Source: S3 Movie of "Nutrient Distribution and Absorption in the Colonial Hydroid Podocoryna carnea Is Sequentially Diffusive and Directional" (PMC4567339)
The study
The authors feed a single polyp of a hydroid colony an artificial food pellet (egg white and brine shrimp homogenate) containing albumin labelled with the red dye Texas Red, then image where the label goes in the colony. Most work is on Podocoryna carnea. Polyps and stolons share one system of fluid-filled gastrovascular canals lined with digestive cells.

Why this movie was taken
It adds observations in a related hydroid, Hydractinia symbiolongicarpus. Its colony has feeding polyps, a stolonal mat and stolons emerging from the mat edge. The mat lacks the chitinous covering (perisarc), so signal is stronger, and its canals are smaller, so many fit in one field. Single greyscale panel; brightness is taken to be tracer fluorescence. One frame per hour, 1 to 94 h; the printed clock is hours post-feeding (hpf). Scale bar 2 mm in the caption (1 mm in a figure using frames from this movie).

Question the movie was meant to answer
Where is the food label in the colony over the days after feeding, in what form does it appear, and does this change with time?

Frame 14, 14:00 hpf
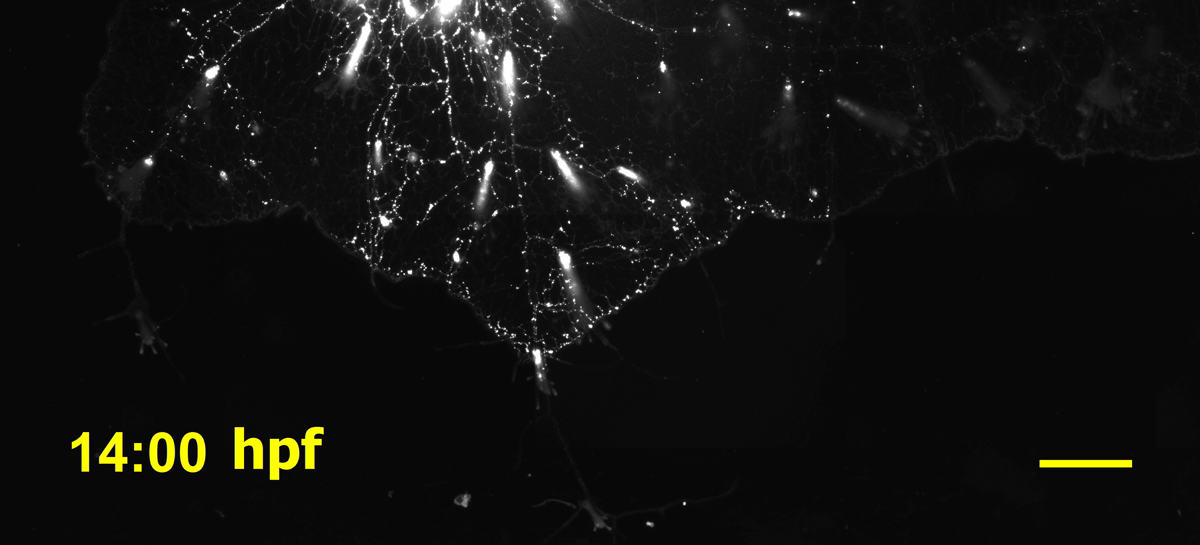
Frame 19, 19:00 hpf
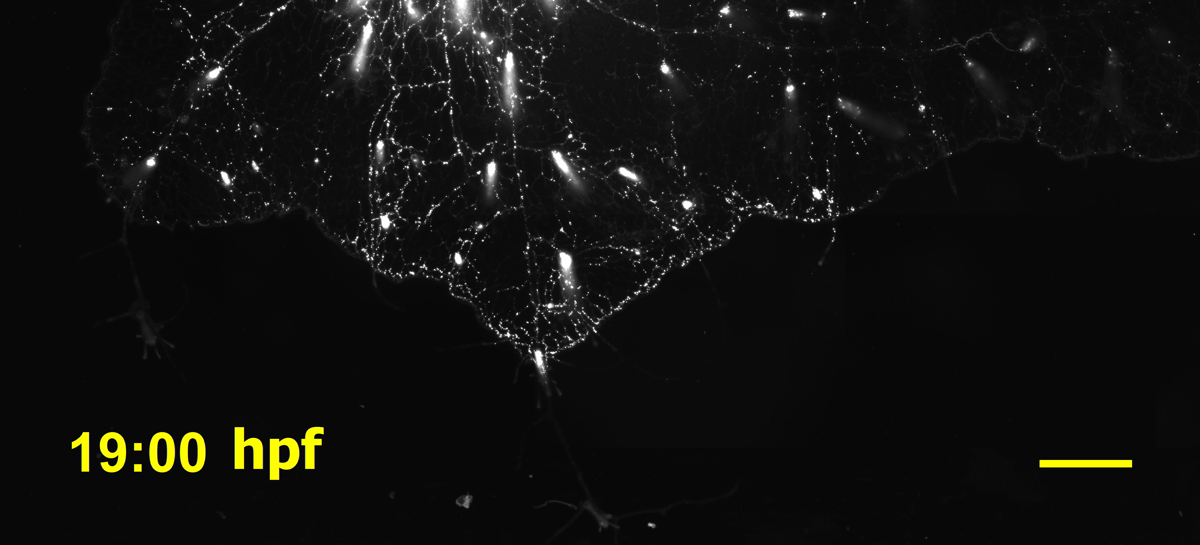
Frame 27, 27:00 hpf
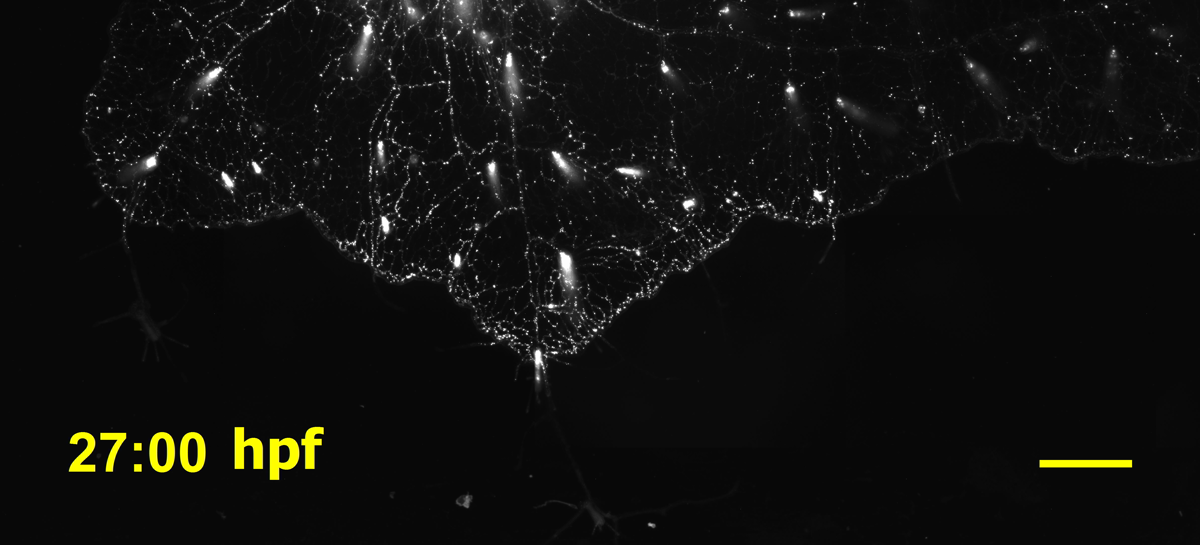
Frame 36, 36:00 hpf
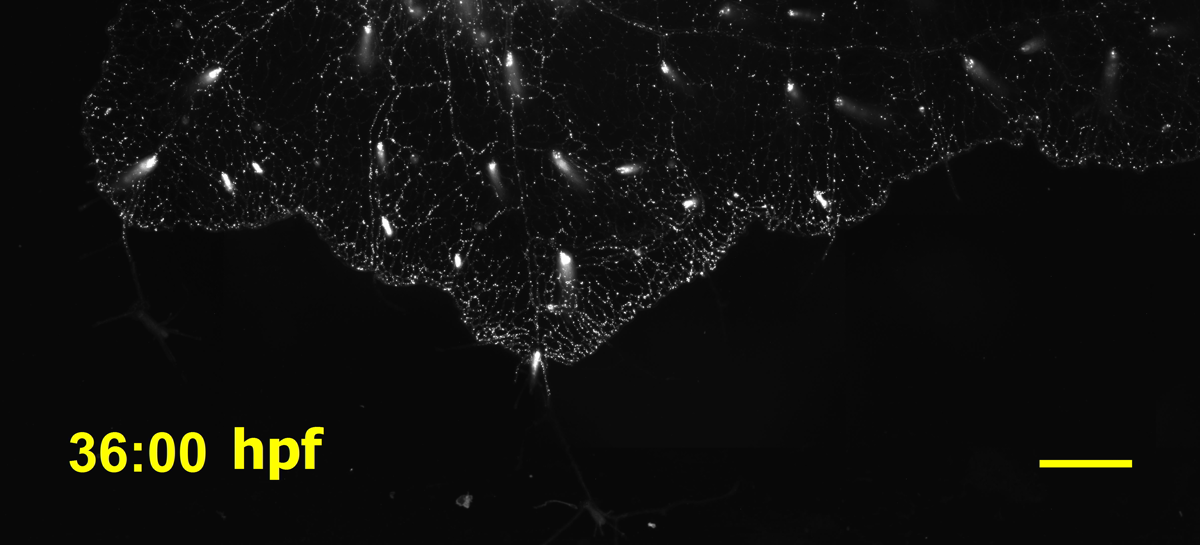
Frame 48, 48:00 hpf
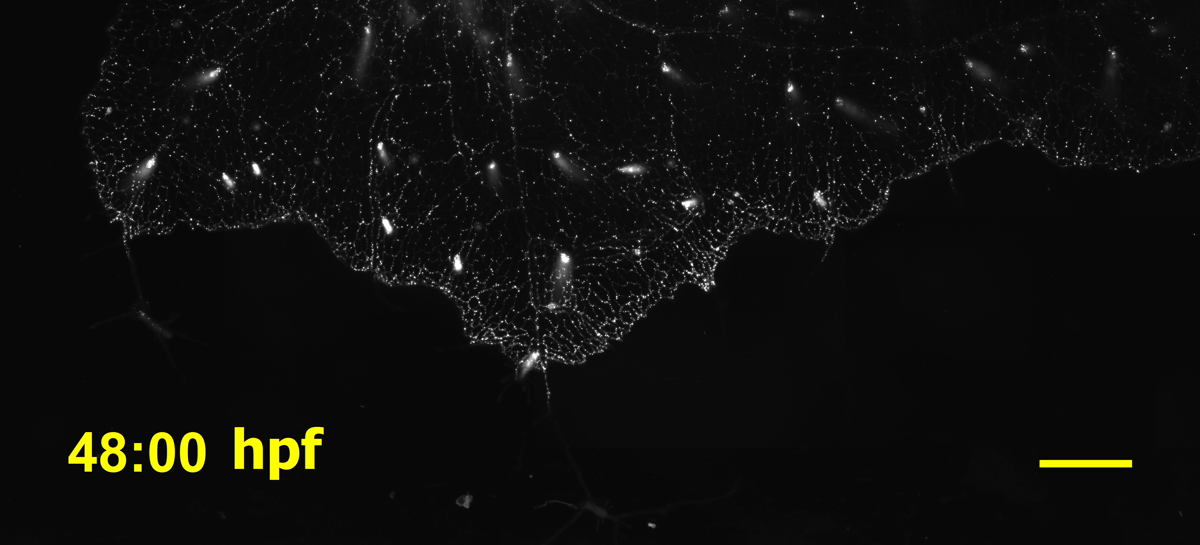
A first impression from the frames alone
Label builds up at the margin while the interior loses it; migration of labelled cells is an untested route. Frames: coarse interior beads become finer and dimmer while dense fine specks accumulate in rows at the margin. Bleaching cannot cause the marginal gain. The notes favour release and re-uptake through canal fluid. Inference: labelled cells could instead move outward within the mat, since migratory stem cells are known in Hydractinia, or tissue growth could carry labelled lining cells toward the edge. Hourly frames cannot separate these, and one would be nutrient transfer while the other would be tissue flow.

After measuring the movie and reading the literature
Food label collects in the spreading colony edge
In one hydroid colony, the food label gained at the edge between about 22 and 40 hours after a meal lies mostly in newly spread edge tissue, while the label spots further in stay where they are, so most of the new label probably comes through the canal fluid, although its arrival was not seen.

What could not be tested comes first: this is one colony at hourly frames, with no unfed colony and no flow block. The route by which most label arrives is therefore inferred.

After a polyp is fed, label leaves it as particles and appears as beads along the mat canals. The first reader saw the central lobe's margin fill while inner canals faded, and asked whether labelled cells move outward.

The change is real but needs rewording. Signal distal to a line 50 px inside the hour-22 edge rises 38% by hour 39, in 10 of 12 sectors; signal deeper than 80 px falls 23%, in 9 of 12. Nearly all the net gain lies beyond the hour-22 edge, because the mat spreads: 19 of 21 lobe positions advance at least 3 px between hours 18 and 42, median 16 px. In a band that follows the edge, bead number is flat and signal rises only 9%; the strip behind gains about 45%.

Contrary to the reader, hourly frames separate the slower routes. Beads persist from hour to hour (about 0.8 matched, 0.1-0.2 by chance). Near the edge they ride outward with the tissue; beyond 80 px they stay put. Tissue flow supplies about 28% of the gain past a line 15 px in, but 3% past a line 50 px in. Among deep beads, 3 of 509 tracks moved out more than 6 px. Allowing faster links gives 10 outward and 11 inward of 474, while 40 simulated migrants at 0.5 to 5 px/h were detected. Tissue flow is real but local, and steady cell migration is not the main route.

Canal fluid is the best remaining candidate. Labelled material shifts within minutes in canals of the related Podocoryna, and the paper describes circulating particles. Very fast, intermittent or canal-borne cells would look the same. Interior canals are not shown to be the source: their loss is smaller than the gain, beads fade in place, and polyps also lose signal.

The paper reports late peripheral delivery and bright growing tips, and argues that rapid rises are too quick for cell movement. Mat-edge expansion is a known growth mode. Not found in print is the timed mat-edge advance with newly gained label in the moving strip. It is not a clean pulse: 5 of 21 positions shifted before hour 18, 8 of 21 moved on after hour 42, and poorly labelled stretches advanced too. Feeding is not shown to cause it. An unfed colony and minute-interval imaging of the margin would settle both points.

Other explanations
1. Slow or moderate migration of individual labelled cells (0.5-5 px/h) as the main route: about 3%. Against: 3 of 509 deep tracks, symmetric displacements at the wide radius, spike-ins detected.
2. Very fast, intermittent or canal-borne labelled cells: about 12%. Not excluded; they would look like circulating particles. One-frame beads are only 4-7% everywhere, with no large interior excess.
3. Tissue flow alone: about 5% as main route, but seen as a local contributor (28% at the 15 px line, 3% at 50 px).
4. Fading in place by bleaching or digestion: probably explains part of the interior loss; it cannot make the distal gain. Interior loss to f39 (154 units) is smaller than distal gain (266), and polyps in view also lose raw signal (11,635 -> 9,125), so interior canals are not shown to be the source.
5. Artefact of drift, saturation or edge threshold: about 3%. Against: registration, few saturated pixels, gradient edge method agrees.

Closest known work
Nearest: PMC4567339 (source, opened). Same: late delivery to the periphery and label at growing tips. Left as new: the mat-edge advance in S3 with its timing, the tissue-flow share, and the bead-tracking result.
PMC7098123 (opened, passages): Hydractinia colonies grow by expanding the mat edge or elongating stolons; no post-meal timing, no label.
PMC4421858 (opened, passages): i-cells migrate to the head blastema within 24 h of decapitation; different tissue, injury, and cell type.
PMC11876637 (opened, passages): colony growth relies on migratory i-cells; no nutrient tracing.
PMC4659590, PMC4582120, PMC4892489, PMC3743812: search abstracts only. Older closed-access hydroid growth and cell-movement work could not be read.

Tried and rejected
- First edge masks leaked into background tiles; second had interior holes, so that velocity-by-depth table used wrong depths. Both replaced, then checked with a gradient edge.
- Bead sums clipped at 60 repeated unclipped.
- Threshold edge fails at the tip polyp and near x 975.
- Beads multiplying at the edge: counts flat in the moving band.
- Edge advance set by local label: weak and confounded with lobe shape.
- Using only tracks of 9 h or more could hide movers; repeated for tracks of 2 h or more.
- S4 radial profile only suggestive.

